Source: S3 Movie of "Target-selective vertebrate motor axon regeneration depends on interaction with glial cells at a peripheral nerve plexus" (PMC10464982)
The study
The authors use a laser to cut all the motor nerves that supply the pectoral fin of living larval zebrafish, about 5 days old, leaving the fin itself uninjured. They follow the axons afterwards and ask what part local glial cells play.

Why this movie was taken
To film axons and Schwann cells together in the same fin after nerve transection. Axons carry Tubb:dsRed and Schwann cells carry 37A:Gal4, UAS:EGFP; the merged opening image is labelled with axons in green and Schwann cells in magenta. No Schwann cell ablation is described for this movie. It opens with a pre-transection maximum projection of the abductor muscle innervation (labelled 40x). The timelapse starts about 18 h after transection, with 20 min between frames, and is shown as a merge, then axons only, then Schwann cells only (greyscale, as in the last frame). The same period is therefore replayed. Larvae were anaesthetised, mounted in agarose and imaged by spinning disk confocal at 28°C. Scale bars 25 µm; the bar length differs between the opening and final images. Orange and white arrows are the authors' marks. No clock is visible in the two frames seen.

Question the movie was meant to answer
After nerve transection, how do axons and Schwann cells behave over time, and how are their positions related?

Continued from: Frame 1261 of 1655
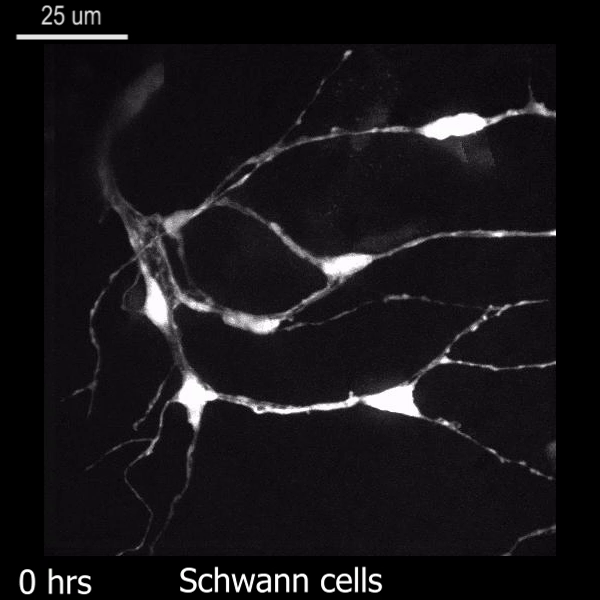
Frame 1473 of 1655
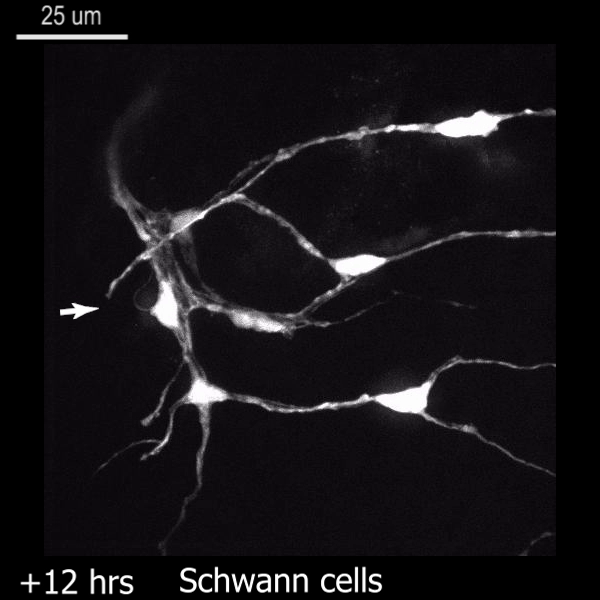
The Schwann cells keep their cell bodies and main tracks for 12 hours while pruning thin side branches. The process beside the plexus (arrow) is still long at about +3 hours but has lost roughly 20 µm by +4, with small beads left beyond its new tip. It then stays short, varying by a few micrometres, so it probably thinned or broke and recoiled. A fine branch off the upper track fades over about six hours, and one on the lower track collapses to a stub that is later smoothed away.

The thin free process beyond the middle cell body behaves differently: it withdraws to a short, branched tuft by about +6 hours, then extends again by +12, as axons grew from that fork. In the axon view, a branch on this route has its tip about 6-8 µm ahead of detectable EGFP at +6 to +7 hours, so axons probably led and the Schwann process followed. The thicker outer process of the next cell differs again: it was already in place before axons grew along it.

Around the plexus, the mottled glial mesh becomes parallel strands, probably as Schwann cells realign along returning axons and debris clears.

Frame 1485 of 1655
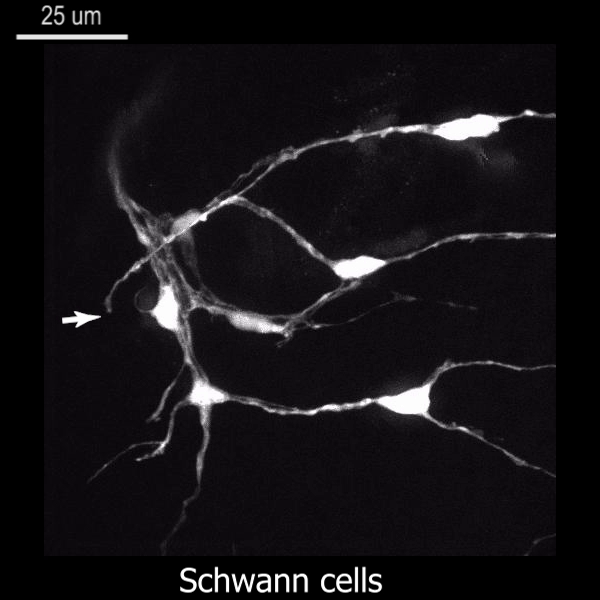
The shortened Schwann cell process beside the plexus (arrow) is growing again. Its tip lengthens by roughly 3 µm into a curved end over about 40 minutes, while nearby Schwann cell bodies hardly move. The shaft becomes thinner and slightly beaded as it extends, suggesting cytoplasm spreads along it. The gain is within the few micrometres by which the stub has varied since its collapse, so it fits continued probing, probably driven by actin, better than a change to sustained growth. Timing and shape suggest this is the curved tip that the merge then showed as lost around +13 hours.

At the middle fork, the Schwann cell beside it sends out a short side process of about 3 µm, where there was only a nub. Its longer, thin outer process barely advances. The cell bodies and main tracks stay in place, so remodelling remains confined to fine process tips. Without the axon channel, contact with regrowing axons cannot be judged.

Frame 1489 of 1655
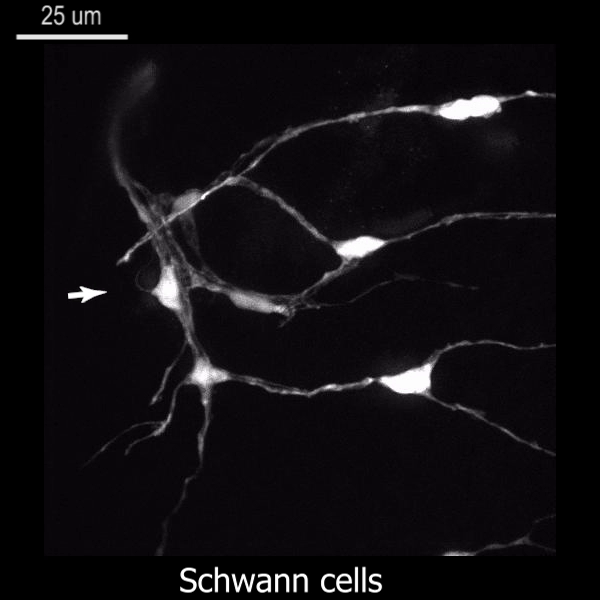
The Schwann cell beside the plexus appears to lose the process tip it has just regrown. Once the shared movement of the fin is discounted, about 5 µm of the curved end is gone within one 20-minute imaging step, leaving a straighter shaft with a slightly swollen tip. This is the same image pair as in the merge at about +13 hours, so the replay is not independent evidence. Loss this fast after slower extension would fit an unstable, actin-rich tip that failed to anchor and recoiled. But the fin jumps and EGFP dims by about a quarter in every cell in this step, so the tip may instead have left the imaged depth.

Near the fin base, a side branch of the lower Schwann cell lengthens by about 3-4 µm, so neighbouring processes may behave independently, with the same caution. The new side process at the middle fork survives, and its long outer process holds its length.

The upper-track cell body now looks notched. Lower brightness, tilt or a change of shape could each reveal this, and division is not established. The main tracks remain continuous.

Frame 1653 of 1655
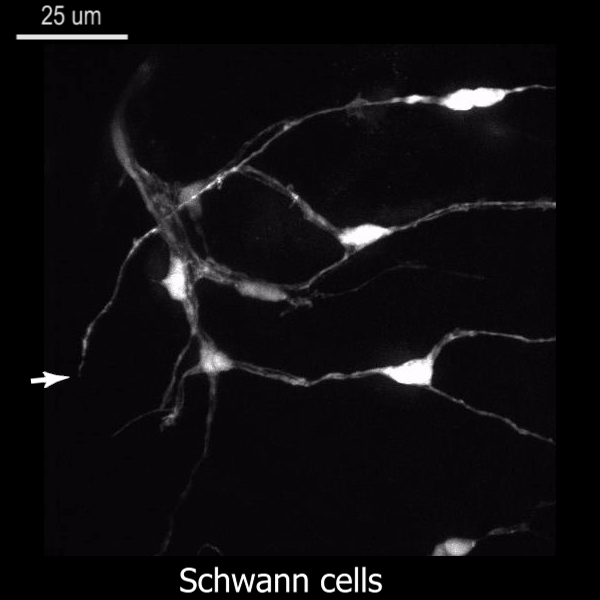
The Schwann cell beside the plexus keeps probing and finally sustains its growth. Its process (arrow) regains most of its missing tip within one imaging step of +13 hours, lengthens, drops back by some 8 µm in the single image at +16, and recovers within about 40 minutes. It then grows to nearly 40 µm by +22. In the merge and axon view, Tubb:dsRed signal lies along the inner part of this process and extends faintly to its tip after about +17, well above the leakage in axon-free Schwann processes. Schwann process and axon are therefore probably extending together, although dsRed held inside the Schwann cell cannot be excluded and neither is clearly in the lead.

Other Schwann cells remodel where axon routes diverge. The bridge beyond the upper fork becomes multistranded and sprouts short side spikes from about +17 hours, around when axons complete their crossing, suggesting a local response to axon contact. The upper outer track, where axons stalled, becomes thinner and develops a small ruffled tuft, but stays continuous. This makes a full glial break an unlikely cause of that failure; thinning could still be cause or consequence.

The notched cell body remains single, with no sign of division. The main scaffold therefore lasts to about 40 hours after the cut, while its fine processes keep changing.

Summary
Pectoral fin motor axons share branching tracks with Schwann cells, and cutting the nerves removes the axons but leaves most of the glial network. Before transection, continuous axon bundles cover the abductor muscle. By about 18 h after the cut (0 h of filming), mostly axon debris remains, while Schwann cell bodies and long processes still outline the nerve paths. The breakdown itself was not filmed.

Axons then regrow from the dorsal plexus. Over the first 8 h the upper bundle advances about 20 µm, while middle axons wait about 4 h at a fork before branching. One group then covers about 20 µm of an existing Schwann process in under two hours. From +13 to +17.5 h axons cross a pre-existing glial bridge and join the middle track. Others branch into muscle as debris shrinks. Schwann cells keep their main tracks while fine processes withdraw, regrow and remodel near returning axons. By +22 h (about 40 h after the cut), innervation is partly rebuilt and still sparser than before.

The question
The movie answers this clearly for positions and behaviour, but only partly for guidance. Axons degenerate, whereas Schwann cell bodies and main tracks persist (frames 1, 349 and 409), as in the acutely cut zebrafish lateral line nerve (PMC4457030). Regrowing axons mostly follow glial tracks already in place (617, 861), including a bridge present at 0 h and filled by axons later (1261, 1257). Schwann cells are not static: fine processes retract and re-extend (1473-1653).

The match is imperfect. Some axons enter muscle without detectable EGFP, some run ahead of a Schwann process that follows, and one continuous track gains only faint axon signal. This is one fin without Schwann cell ablation, so it shows association and timing, not need. In the study's ablation movie (S4), regrowing axons form a tangle near the plexus instead of the control's ordered bundles, which supports a guiding role there. Initial degeneration was missed.

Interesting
1. Axons spread onto the upper track but their visible bundle stalls before the next Schwann cell, although the glia there remain continuous (861, 1257, 1653). dsRed beyond the stall rises nearly tenfold with little change in EGFP, so a thin axon probably explored it, although the cell body brightens too. Local adhesion, signalling or lack of followers could matter. The stall is fairly certain, its cause is not. Cutting that process in some fish and filming single labelled axons would test it.

2. The Schwann process beside the plexus collapses by about 20 µm within an hour, fluctuates, then reaches nearly 40 µm. dsRed lies along its inner part and later to its tip, above the leakage in axon-free processes, so a thin axon probably grows with it. Spectrally separated labels and faster imaging would show which leads, and exclude dsRed taken up by the cell.

3. Terminal branches extend through muscle without visible glia, and one turns toward the lower track. Near the middle fork, an axon tip is 6-8 µm ahead of a Schwann process that later extends along the route. Muscle cues may take over locally, with glia following. Confidence is moderate, because expression may be mosaic. A second glial label and synaptic markers would test this.

